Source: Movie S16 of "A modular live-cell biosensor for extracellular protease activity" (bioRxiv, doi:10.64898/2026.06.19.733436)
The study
The authors build eNRGies, genetically encoded sensors that turn cleavage outside the cell into movement of a fluorescent protein inside it, and use them to follow proteases, including the cell-surface protease ADAM17, in living human cells.

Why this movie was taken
It follows single MCF10A human breast epithelial cells in monolayers carrying the ADAM17 sensor (TGFα cleavage site) and an ERK sensor. EGF (100 ng/ml) is added at time 0. Five rows show five example regions, each with a cell outlined. Left: sensor overlay, extracellular mEGFP (cyan) and intracellular FusionRed, FR (magenta). Middle: FR alone; by design, cleavage by ADAM17 and then γ-secretase frees FR from the membrane to enter the nucleus. Right: ErkKTR-iRFP, which is nuclear when ERK activity is low and moves to the cytoplasm when it is high. Spinning-disk confocal; the printed clock runs from -25 to 620 min, about 5 min per frame. Scale bar probably 20 µm, as in the matching figure.

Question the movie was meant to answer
How do the two sensors behave over time in individual cells before and after EGF, and are they related?

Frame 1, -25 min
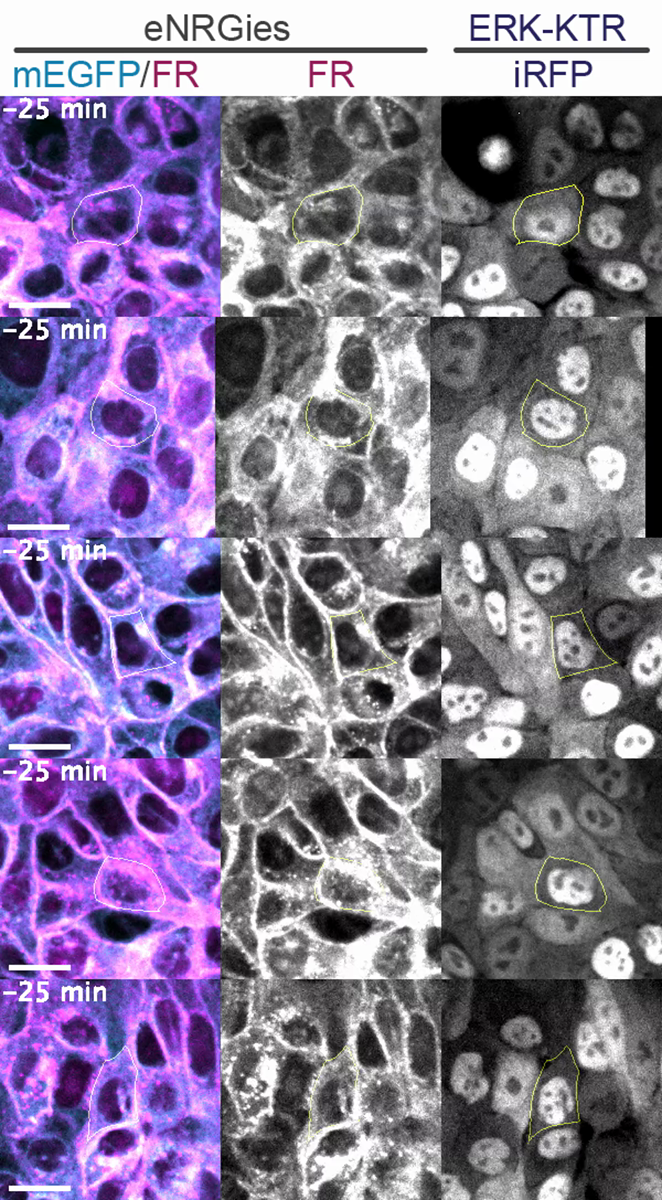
These MCF10A cells form a packed epithelial sheet in which growth-factor signalling and surface proteolysis can feed each other. EGF binds EGFR and drives Ras-Raf-MEK-ERK signalling; in other work, ERK promotes ADAM17 activity, and ADAM17 sheds ligands such as TGFα that re-activate EGFR on the same or neighbouring cells. The experiment asks whether an EGF pulse to ERK is followed by cleavage of the sensor's TGFα site in the same cell. The KTR can shuttle within minutes, whereas nuclear FR must build up through two successive cuts, so it should lag and reflect accumulated cleavage minus loss.

Before EGF, most sensor appears uncut: FR lines cell borders together with mEGFP, and most nuclei are darker than their surroundings. FR also fills perinuclear areas and puncta, probably sensor in the secretory pathway and endosomes or lysosomes. Some nuclei already hold faint FR, which could mean basal cleavage, though out-of-focus light may contribute.

ERK activity is low in most cells. In all five outlined cells KTR is concentrated in the nucleus, at roughly 1.7 to 2.4 times the cytoplasm, and is excluded from nucleoli. The sheet is not uniform: several neighbours have more even KTR, which suggests some ERK activity without added EGF.

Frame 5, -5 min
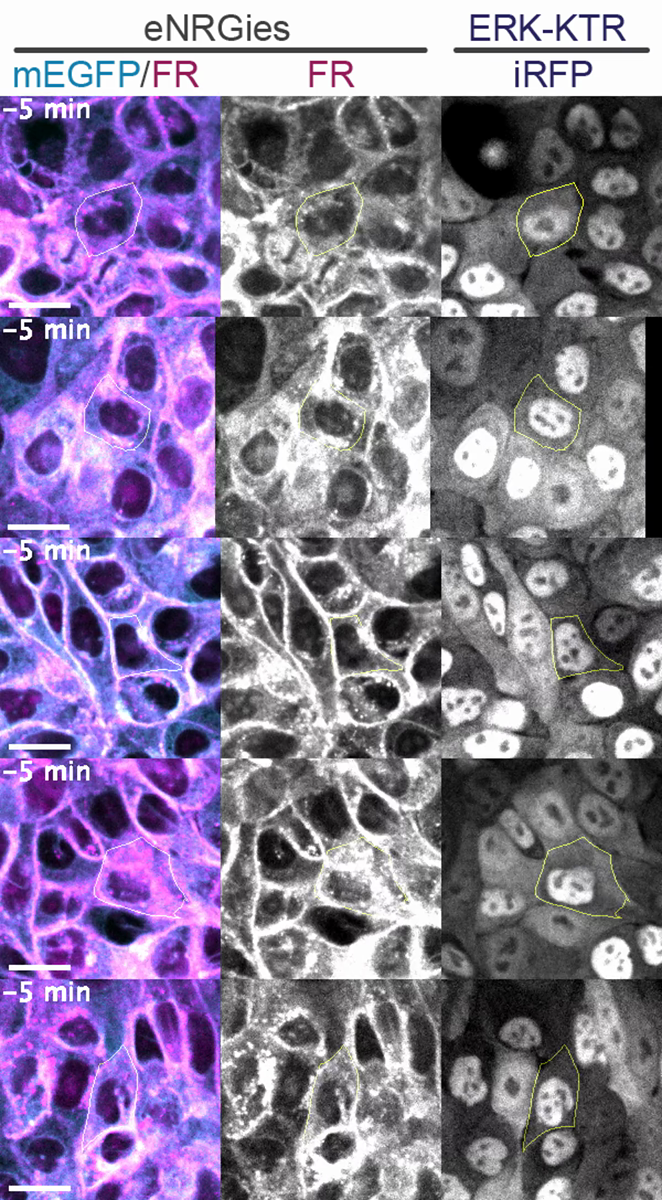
Without EGF, the sheet holds a nearly steady signalling baseline. All five outlined cells keep KTR concentrated in their nuclei, so ERK stays largely off in them. FR stays mainly at borders and in perinuclear puncta, with no clear nuclear gain, so any basal cleavage is probably slow or balanced by FR loss. The sensor-bearing puncta rearrange between frames, consistent with continuing vesicle traffic.

The sheet is still proliferating: just below the top-row outlined cell, a neighbour divides. Its chromosomes exclude FR, first as one dark mass, probably a metaphase plate that tilts, and by -5 min as two bars in the forming daughters, consistent with late anaphase or telophase. KTR is diffuse there, probably because the nuclear envelope has broken down, so neither KTR nor nuclear FR can be read as signalling in that cell until nuclei re-form.

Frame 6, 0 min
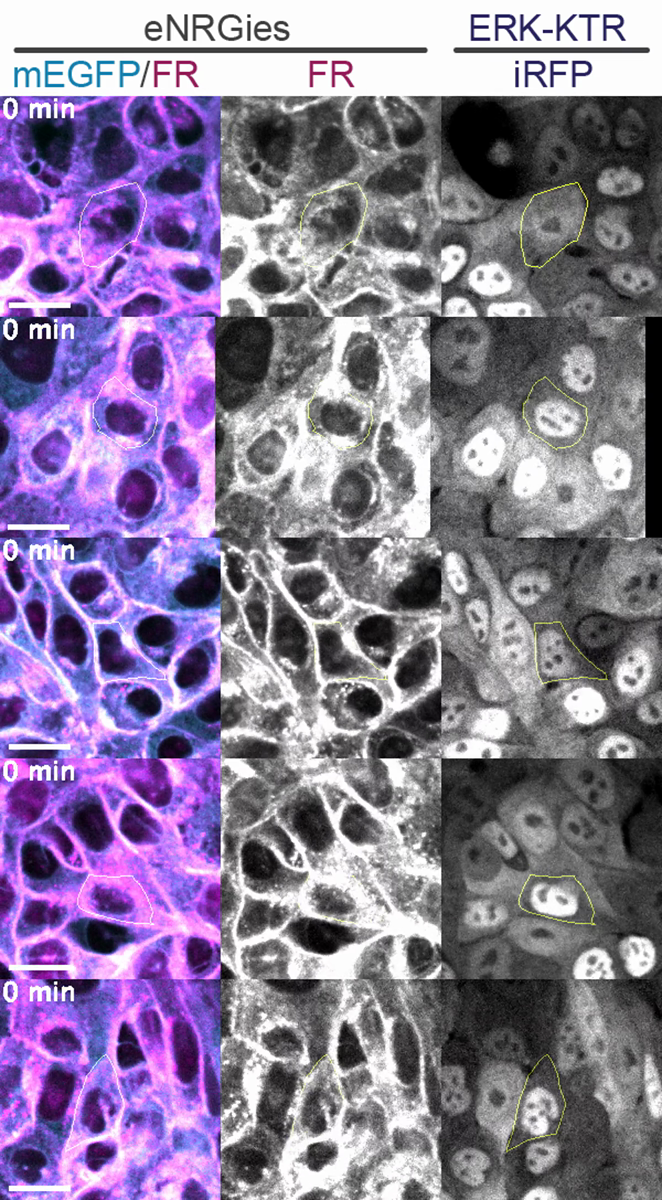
ERK has just begun to switch on in parts of the sheet, so this frame, labelled 0 min, is already the first moment of the EGF response and not a clean baseline. The top-row cell's KTR drops from about 1.7 to about 1.25 times its cytoplasm within one frame, and row three's outlined nucleus has started to pale. Some neighbours are further on: in row three two nuclei that held bright KTR at -5 min are now darker than their cytoplasm, and in row five the cells above and to the left of the outlined one have lost much of theirs. A focus change accompanies this frame, but it would not turn nuclei darker than the cytoplasm around them. EGFR and the Ras-Raf-MEK cascade can therefore act within minutes, faster in some cells than in others: the outlined cells in rows two, four and five still hold KTR firmly in their nuclei.

FR still lines cell borders and puncta, without clear nuclear gain, so cleavage has not visibly risen.

Below the top-row cell, one chromatin bar stays sharp while its partner in the other forming daughter is less distinct, as expected if the two sets lie at different depths.

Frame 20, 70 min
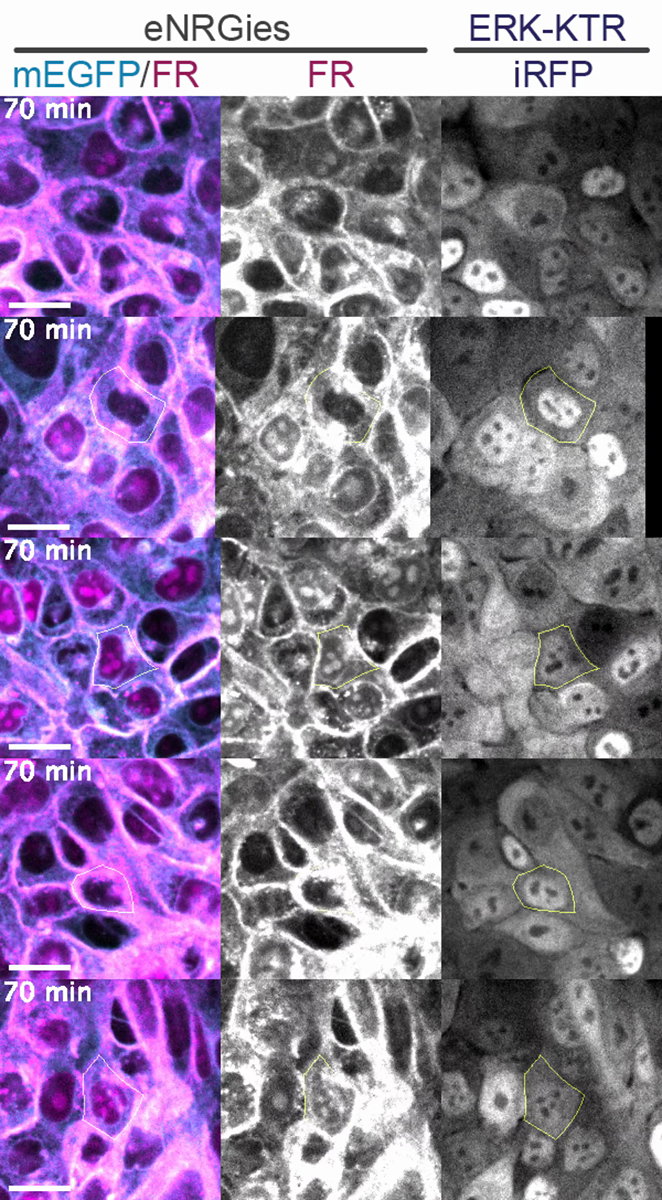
EGF switches on ERK in most outlined cells within minutes, and nuclear FR builds up later. KTR leaves the nuclei of rows one, three and five by 5 min and of row four by 10-15 min, consistent with rapid EGFR-Ras-MEK signalling. How long ERK stays on then differs between cells. In row one KTR starts back by 20 min, is as nuclear as before EGF at 35-60 min, and leaves again by 70 min, so a pulse of roughly 20 min is followed by a second activation. Row four's KTR is partly nuclear again by 70 min, and row three's is starting to return.

FR brightens in many row-three nuclei from about 25-35 min, including the outlined cell, and in row five's from about 50 min. This suggests rising ADAM17 then γ-secretase cleavage; the lag fits the time needed for cutting, import and accumulation. FR concentrates in spots matching the KTR-free nucleoli, probably by binding there. Row one's brief pulse brings no FR gain, and row four's response has brought none so far, so ERK activation as such does not guarantee freed FR.

Row two's outlined cell keeps nuclear KTR and a dark FR nucleus, while its neighbour loses KTR and gains FR.

Beside row three's outlined cell a neighbour divides: its chromosomes separate at 45-50 min and a furrow splits it by 55 min.

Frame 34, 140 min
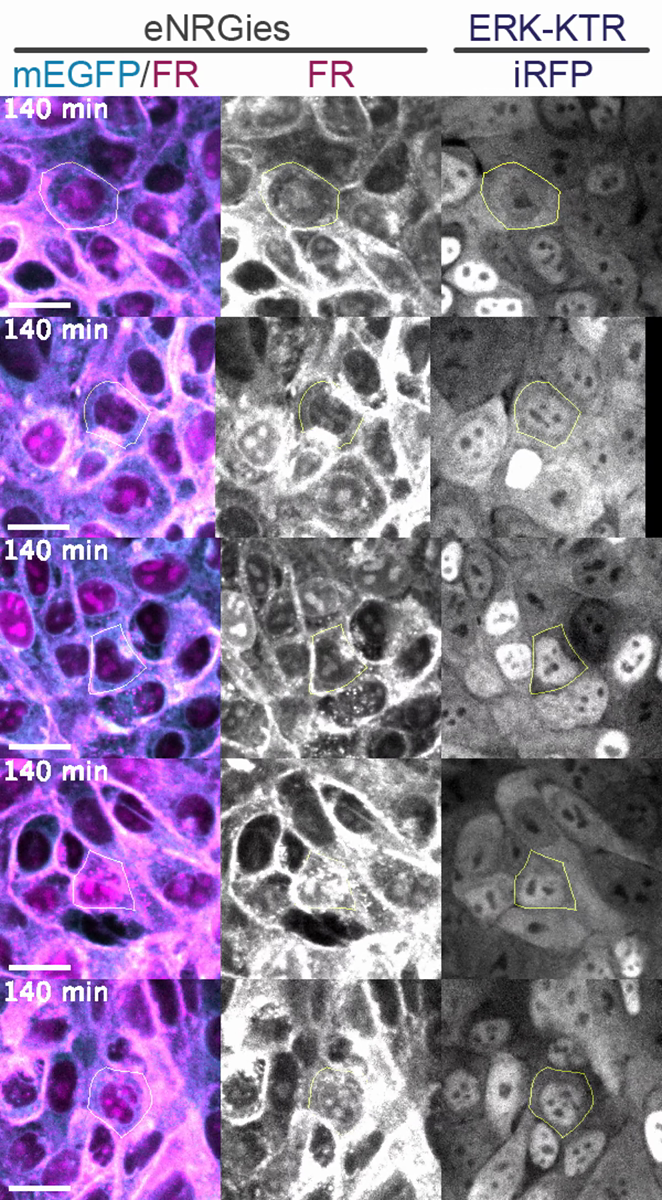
ERK activity is no longer one shared EGF response: cells now switch on and off at their own times, while FR integrates cleavage more slowly. Row one shows this most simply. Its second activation, begun at 65-75 min, is sustained, with KTR slightly below the cytoplasm throughout, and nuclear and nucleolar FR climb from about 85-95 min to a plateau near 120-140 min. The earlier, shorter pulse in the same cell gave no FR, so yield seems to depend on how long ERK stays on.

Row two's outlined cell holds KTR in its nucleus until 105 min, loses much of it by 115 min, then gains modest nuclear FR by 140 min. This late activation could reflect ligand shed by neighbours, though a delayed response to EGF is also possible.

The two daughters of the cell that divided beside row three's outlined cell fill their re-formed nuclei with KTR by about 75-85 min. Because nuclei must first re-import the reporter, that first filling is not simply ERK falling. They then lose KTR between about 95 and 110 min and regain it by 125 min, which does indicate an ERK pulse in both sisters.

Row four gains nuclear and nucleolar FR from about 110 min while its KTR stays only mildly nuclear. Row three's outlined nucleus dims in FR as KTR returns, suggesting that loss, perhaps by degradation, now exceeds supply. Row five keeps much of its FR although KTR becomes more nuclear, consistent with FR outlasting ERK activity.

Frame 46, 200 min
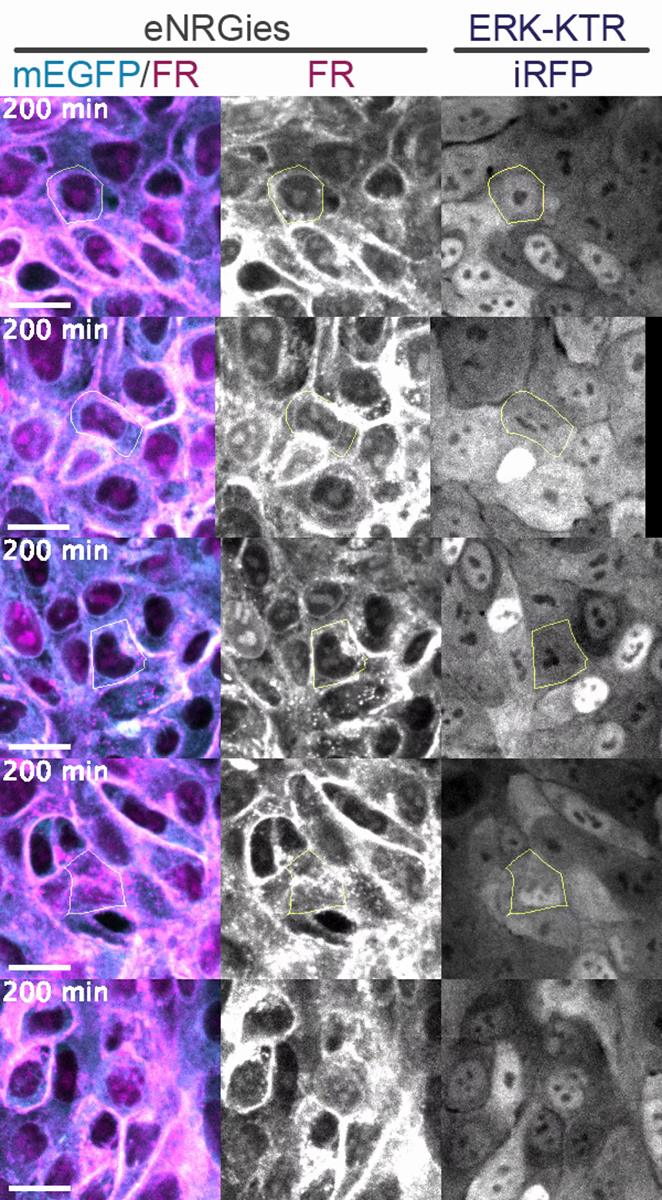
The first wave of nuclear FR is now ebbing, which suggests that cleavage by ADAM17 and γ-secretase has slowed enough for loss to exceed supply. In row one, the outlined nucleus loses about a third of its FR by 190-200 min as KTR returns to a modestly nuclear distribution from about 165 min. Row four's nuclear and nucleolar FR fades after about 160 min while KTR still mildly favours the nucleus, though this nucleus may also be leaving focus. Row five loses FR by a similar fraction, with KTR clearly nuclear, so FR outlasted the fall in ERK activity but not for long. Border FR persists, so bleaching alone is unlikely; degradation of freed FR, perhaps with some export, is more probable.

ERK does not stay off everywhere. Row two's outlined cell ends its first activation, with KTR nuclear again at about 145-180 min, and then starts a second by 185 min; its nuclear FR holds or rises a little while the brighter nuclei of its neighbours fade. Row three's outlined cell keeps nuclear KTR until about 180 min, then loses it by 190-200 min, also a second activation. The two events fall within about 10 min of each other in separate regions, so a local ligand relay is not needed to explain their timing. Row three's nuclear FR has not yet risen, as expected if FR lags.

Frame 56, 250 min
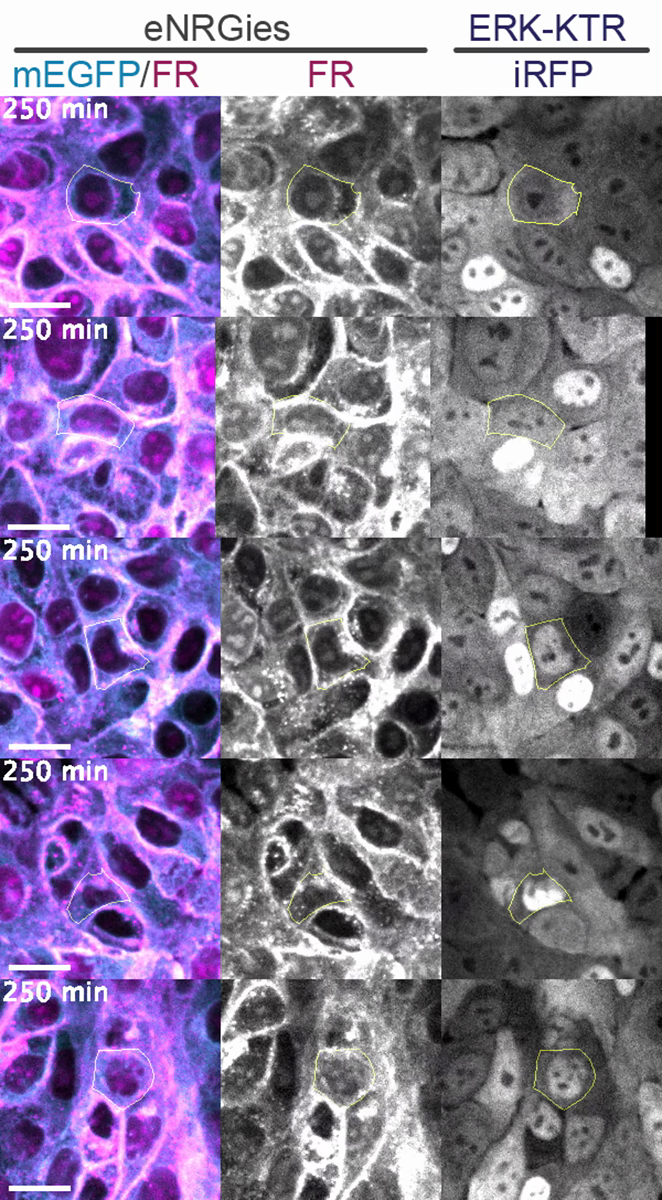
ERK activity is now mostly low or sporadic, and without sustained ERK drive nuclear FR stays modest. KTR becomes more concentrated in the nuclei of the outlined cells in rows four and five. Row four's nucleus was partly out of focus, but by 240-250 min KTR clearly exceeds its surroundings, while nuclear FR stays dim. Row five's nucleus still holds some FR, consistent with slow loss.

Row three's second ERK pulse was short: KTR is still cytoplasmic at 210 min, begins returning by about 215-225 and is clearly nuclear by 250. Nuclear FR rises only slightly, much less than in the first wave, so a brief pulse may release little FR. Row one's cell goes the other way and starts a new activation: KTR passes from mildly nuclear at about 205 min to well below the cytoplasm by 245, with no FR gain yet. Row two's cell keeps nearly even KTR and modest FR, while a neighbour switches ERK off.

Below it, another cell divides. Its nucleus breaks down at about 205 min, the chromosomes form an FR-excluding plate by 210-220 min, and by 230 min two chromosome sets lie on either side of a cleft, so the daughters have separated about 25 min after envelope breakdown.

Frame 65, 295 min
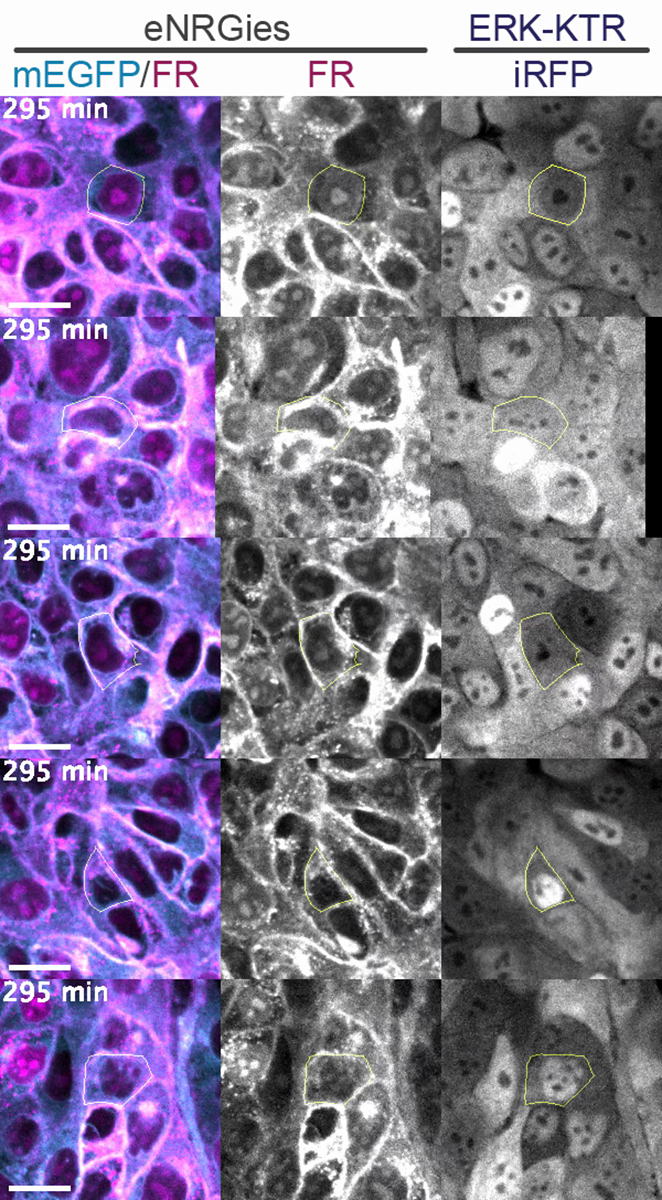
ERK is switching on again in small groups of cells, and cleavage follows in some of them. In row three, the left neighbour of the outlined cell empties its KTR-filled nucleus between about 265 and 275 min, and the outlined cell does so by 280-295 min, its third activation. This local sequence would fit one cell shedding TGFα-like ligand onto the next, though ligand itself is not seen. Nuclear FR in the outlined cell is only slightly brighter, as expected so early.

Row one supports the lag: KTR had already moved toward the cytoplasm by 250 min, and FR now builds up in the nucleus and nucleolus. Several strongly KTR-nuclear neighbours also shift toward even KTR.

Where ERK stays low, freed FR is not replenished. Row four keeps intensely nuclear KTR with a dark FR nucleus, and row five's FR fades slowly, while a neighbour to its left gains nucleolar FR. Row two is an exception: its nucleus loses FR although KTR remains nearly even, so modest ERK activity does not always sustain cleavage.

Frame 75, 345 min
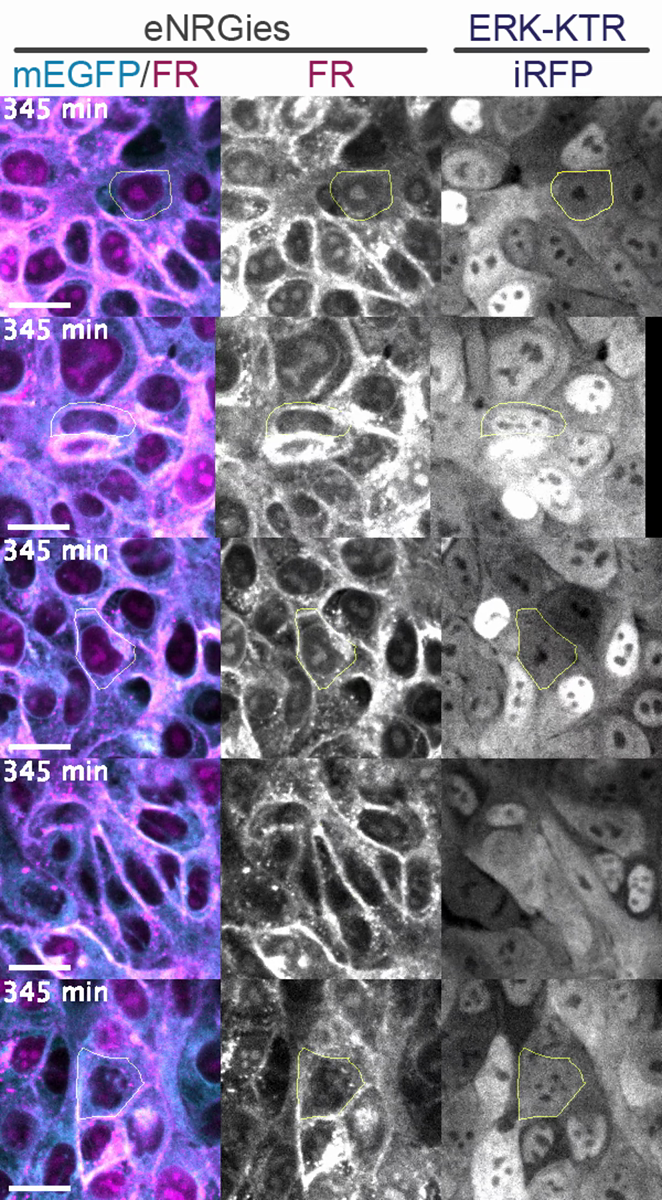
Cells with sustained ERK activity keep or gain freed FR, while others are only restarting ERK. In row three, the outlined cell's third activation lasts at least 50 min, with little KTR returning to the nucleus, and FR now builds up in its nucleus and nucleolus. Its shorter second pulse gave almost none, which supports cleavage depending on how long ERK stays active. Row one keeps most of its nuclear FR with KTR still below the cytoplasm, but both are drifting: KTR is closer to even by 335-345 min and FR is slowly falling.

Row four's intense nuclear KTR vanishes between 305 and 310 min. The FR-dark nucleus keeps its place and shape across this step, so this is most likely true ERK-driven export, as abrupt as the first response to EGF. That nucleus stays FR-dark through 340 min; the outline is absent at 345. Row five's KTR leaves the nucleus over about 310-335 min, another restart, without a clear FR gain yet. Row two's becomes more nuclear, so ERK falls and FR remains low; its nucleus is now flattened along the compact, ring-bordered cell below it.

Left of row four's outlined cell, a neighbour enters mitosis: its nuclear FR disperses at about 315-320 min, then an FR-excluding chromosome mass appears by 330 min.

